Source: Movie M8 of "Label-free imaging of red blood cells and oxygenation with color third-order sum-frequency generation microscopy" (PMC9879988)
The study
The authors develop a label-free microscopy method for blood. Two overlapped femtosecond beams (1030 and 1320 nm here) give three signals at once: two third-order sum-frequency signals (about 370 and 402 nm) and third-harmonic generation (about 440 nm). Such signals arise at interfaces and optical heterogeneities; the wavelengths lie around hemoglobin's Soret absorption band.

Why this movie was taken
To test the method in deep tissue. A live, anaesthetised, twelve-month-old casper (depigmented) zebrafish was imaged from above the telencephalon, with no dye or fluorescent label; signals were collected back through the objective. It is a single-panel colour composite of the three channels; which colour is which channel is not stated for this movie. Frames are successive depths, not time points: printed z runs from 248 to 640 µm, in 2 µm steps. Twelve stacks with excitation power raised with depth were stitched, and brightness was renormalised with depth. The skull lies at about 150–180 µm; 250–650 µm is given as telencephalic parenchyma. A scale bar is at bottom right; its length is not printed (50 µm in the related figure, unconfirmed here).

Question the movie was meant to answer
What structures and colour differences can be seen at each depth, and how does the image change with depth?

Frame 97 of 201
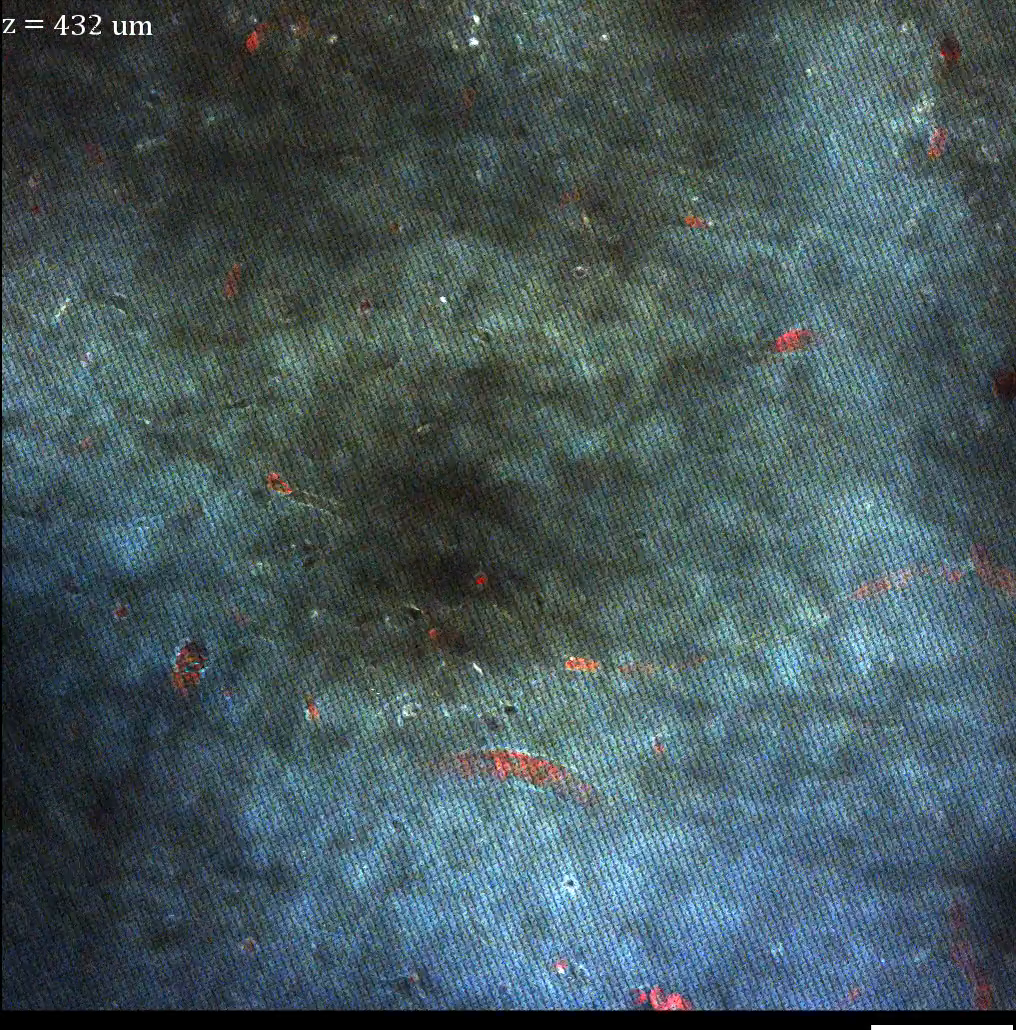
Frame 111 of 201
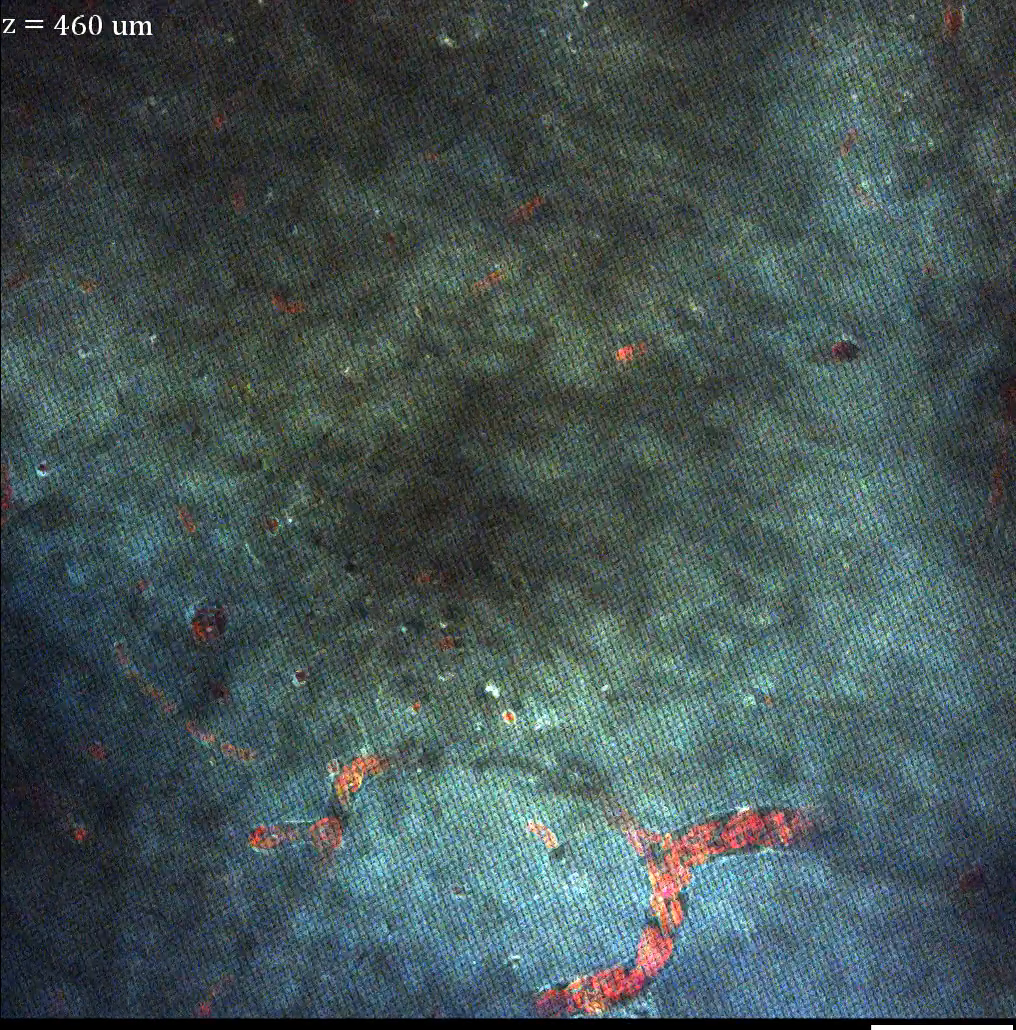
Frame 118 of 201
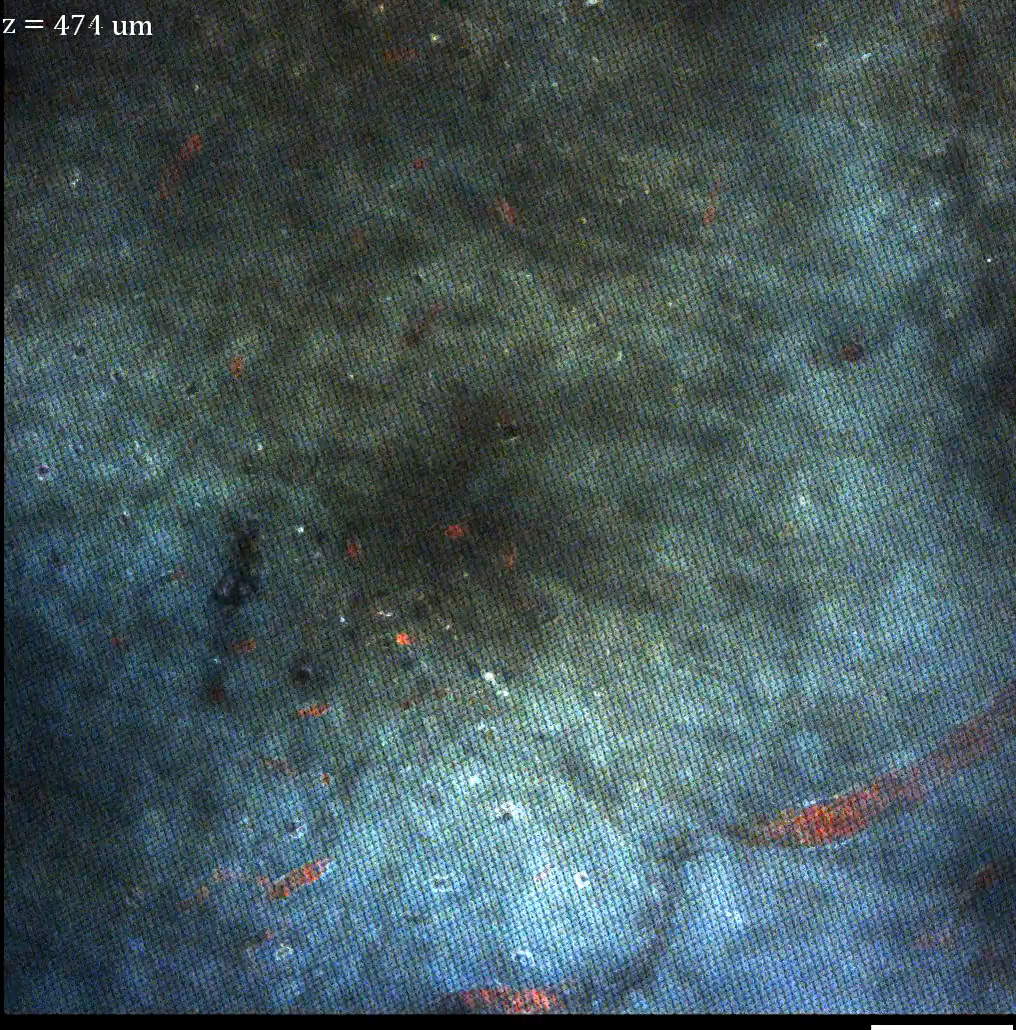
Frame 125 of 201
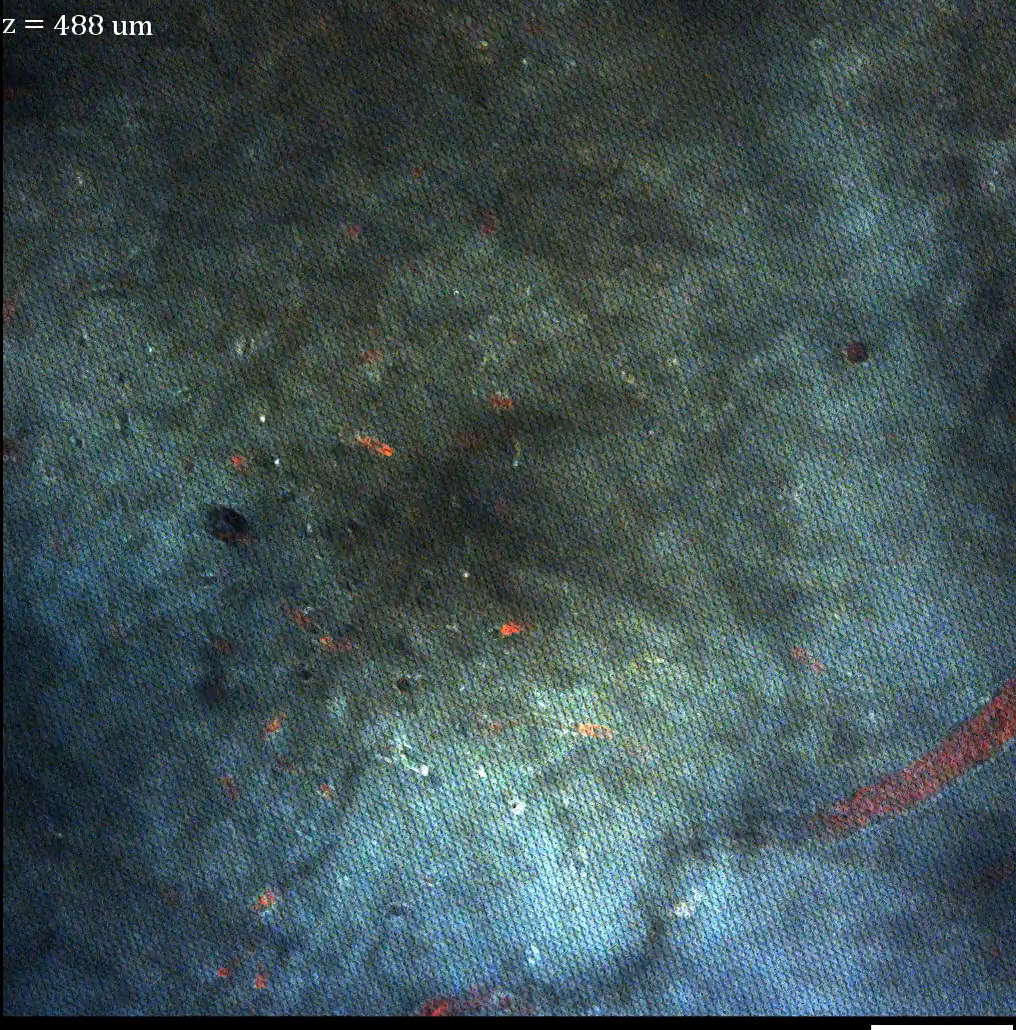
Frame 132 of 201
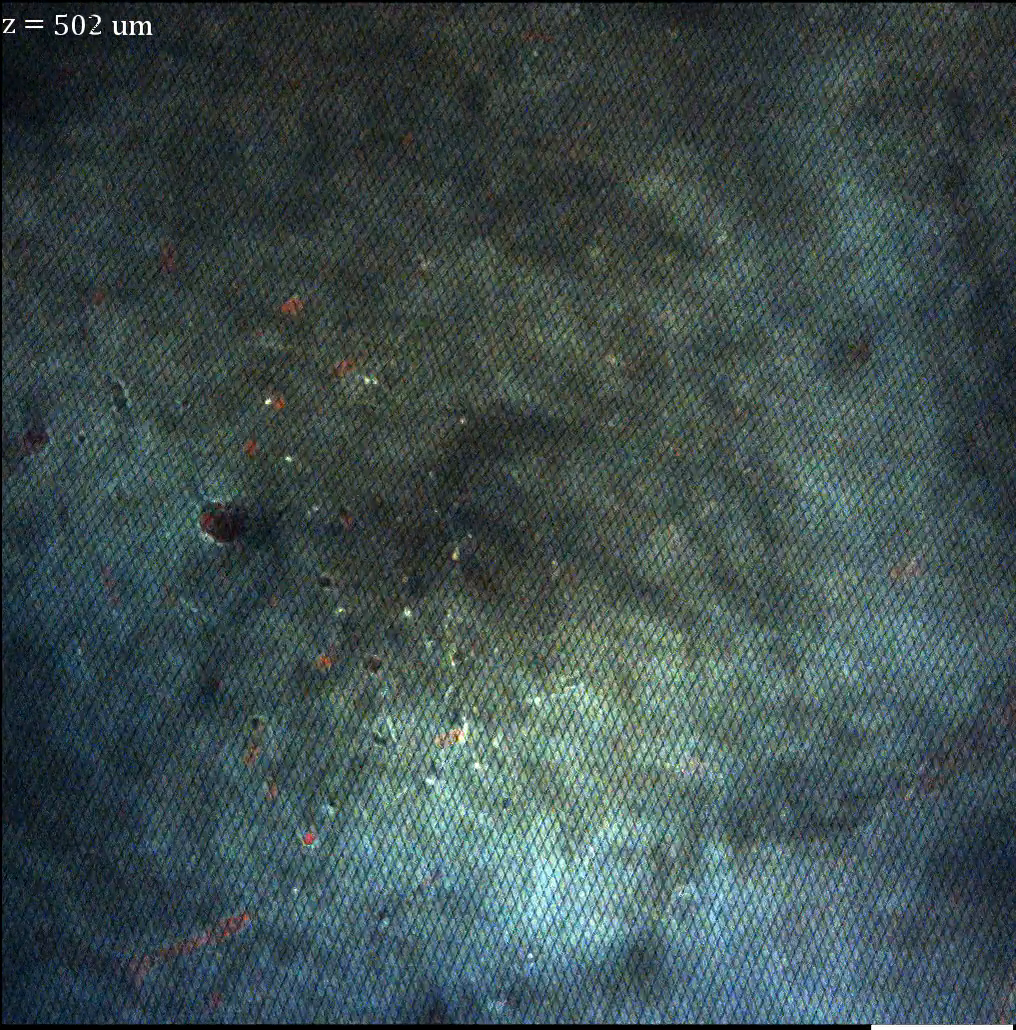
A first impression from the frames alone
Blood in different vessels of one slice has different channel balances. Seen: at 438 µm the arch grades along its length from a more mixed balance to a strongly shifted one. At 448 µm its narrow limb, the junction node and the trunk differ from one another. At 488–494 µm single-file plugs in the bright tissue have a brighter, more mixed balance than the dull, strongly shifted blood of the broad limb in the same slice. Established: oxy- and deoxyhemoglobin have different Soret bands, and the three signals lie around them. Inference: the difference could carry oxygenation or vessel-type information. It could equally reflect blood path length (self-absorption of the shorter wavelengths), wall interfaces in thin vessels, distance of the vessel axis from focus, or local loss through overlying blood. Stack joins cannot explain differences within one slice.

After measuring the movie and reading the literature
Blood colour follows its surroundings and vessel width
In a label-free depth scan of one live adult zebrafish brain, blood in different vessels does show different colour balances, but one part of the difference follows the colour of nearby bloodless structures and the other follows vessel width, so these images alone cannot tell oxygen level or vessel type from optics.

Deciding tests are missing: no hypoxia, no identified arteries or veins and no raw channels exist for this adult fish, so cause is inferred.

Red cells in this zebrafish telencephalon do not all share one colour. In the stack from 474 um down, capillaries in bright tissue have green/red (about 402/440 nm) of 0.78 over 8 frames, against 0.69 over 12 frames of the broad limb, and blue/green of 0.80 against 1.05. In the stack above, the narrow node (0.72, 4 frames) differs from the trunk (0.61, 8 frames). That part of the finding is right. The graded arch is not stable: its bands change as focus moves, and averaged over depth its halves have equal blue/green (0.91) and similar green/red (0.64±0.02, 0.68±0.05).

Two separable trends appear in 5 of 5 stacks tested. The orange-to-magenta component follows nearby tissue (rho 0.84, 0.77-0.89; 264 blocks), and bright bloodless puncta follow it too (0.73; 193 blocks). A cast shared by structures without hemoglobin is unlikely to be oxygenation. The mixed-to-red component falls with vessel width (rho -0.46) and puncta show no such trend (-0.04). The capillary and limb values are those of their width classes.

Several results limit this reading. Green/red of deep blood does not follow tissue green/red (rho 0.08), so tissue referencing cannot explain it away. Node and trunk remain different. Width goes with vessel class, and deoxygenated wide veins would also look redder, so the width trend does not exclude oxygen.

Nor is there one optical mechanism. Overlying blood of 8-12 um lowers green/red by only 2-4%. Reabsorption beneath the focus predicts green/red rising with depth, but 0 of 5 vessels rise throughout: three dip and recover, two fall; the arch rises in 3 of 6 bins. The U-shapes suit border mixing, yet the capillary-limb difference survives in the brightest red pixels (0.80 v 0.66). Edge-of-field mismatch predicts a radial green/red loss that is not seen. In M7, green/red varies 0.59-0.69 along one capillary row, with little dependence on object size.

The paper calibrates the ratio in isolated cells and embryos (Fig. 4), shows these colours without comment (Fig. 5), and leaves deep reabsorption for later analysis. Ratio bias from absorption and scattering is measured in mouse cortex (PMC13540261), self-absorption in larger vessels is reported for THG (PMC4059650). I put 0.85 on a shared cast for blue/green and 0.65 on optics and geometry for green/red.

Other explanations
1. Oxygenation or vein/artery identity. For: 402/440 separates oxy from deoxy cells in vitro (Fig. 4a); direction fits wide veins being redder; node-trunk difference unexplained. Against: B/G follows bloodless structures; G/R varies within one vessel with depth and position; the paper says the 402 nm resonance is less pronounced with this laser. As main cause of the G/R part: 0.15; a smaller share is not excluded.

2. Loss through overlying blood. For: shadowed tissue loses more green than red; G/R falls with depth below the vessel top in 2 of 5 fully printed vessels. Against: 8-12 um of overlying blood lowers G/R by only 2-4%, B/G within 1.5%; 14-24 um about 5%, v 12-15% between branches. Main cause 0.05.

3. Reabsorption by blood beneath the focus. For: detected light is mostly forward-generated then backscattered. It predicts G/R rising with depth in a vessel. Against: 0 of 5 fully printed vessels in f97-117 rise throughout (3 dip then recover, 2 fall); along the arch G/R rises clearly in 3 of 6 position bins, the other 3 dip or stay flat. Contributor 0.35.

4. Mixing with wall, plasma and tissue signal. For: 3 of 5 depth profiles are U-shaped, higher at both borders; bright walls in green and blue. Against: the capillary-limb difference survives in the brightest 30% of red pixels (0.80 v 0.66). Contributor 0.6.

5. Lateral chromatic mismatch. For: the supplement reports a 30±10% TSFG/THG drop at field edges with the other laser; B/G varies with radius (rho 0.70 blood, 0.44 puncta). Against: it predicts lower G/R outward, but G/R v radius is 0.18 in blood and -0.05 in puncta. Not sufficient alone.

6. Stack joins: excluded for within-stack contrasts.

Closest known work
PMC9879988 (opened; source): same data and ratio idea; names reabsorption and field-dependent overlap; does not measure ratio differences between adult vessels.
PMC13540261 (opened, passages), nearest in kind: dual-colour fluorescence in mouse cortex; absorption and scattering bias ratios by up to about 100% near 400 um, with a lumen-depth bias corrected in veins but not arterioles. Differs in contrast, wavelengths, species. Left as new here: only the measured split, in one fish, between a B/G cast shared with bloodless puncta and a G/R trend with vessel width.
PMC4059650 (opened, passages): 425 nm THG of red cells weaker at the centre of larger vessels, attributed to hemoglobin above; one channel, mouse.
PMC6458155 (abstract only): wavelength-mixing multicolour microscopy.
PMC6636997 (abstract only): capillary oxygen heterogeneity in mouse cortex by a calibrated probe, so real heterogeneity is plausible.

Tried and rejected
A first mask defined relative to local tissue colour gave G/R v tissue rho 0.54-0.65 and R2 0.65 with width. That selection forces correlation; with an absolute mask the G/R-tissue link falls to 0.08 in the deep stacks (0.33 over all five), while B/G-tissue and G/R-width hold. Hence tissue-referenced G/R was dropped as evidence. After tissue referencing the width trend is not graded: 0.56, 0.59, 0.57, 0.49 and 0.60, 0.59, 0.58, 0.55; only the widest vessels differ. The absolute mask (R > 1.1 G) caps G/R near 0.9. My claim that G/R rises toward the bottom of the arch was narrowed to 3 of 6 bins. A check returned nothing and was redone; a check was cut off after five vessels. Pixel slopes of green on red were too noisy.

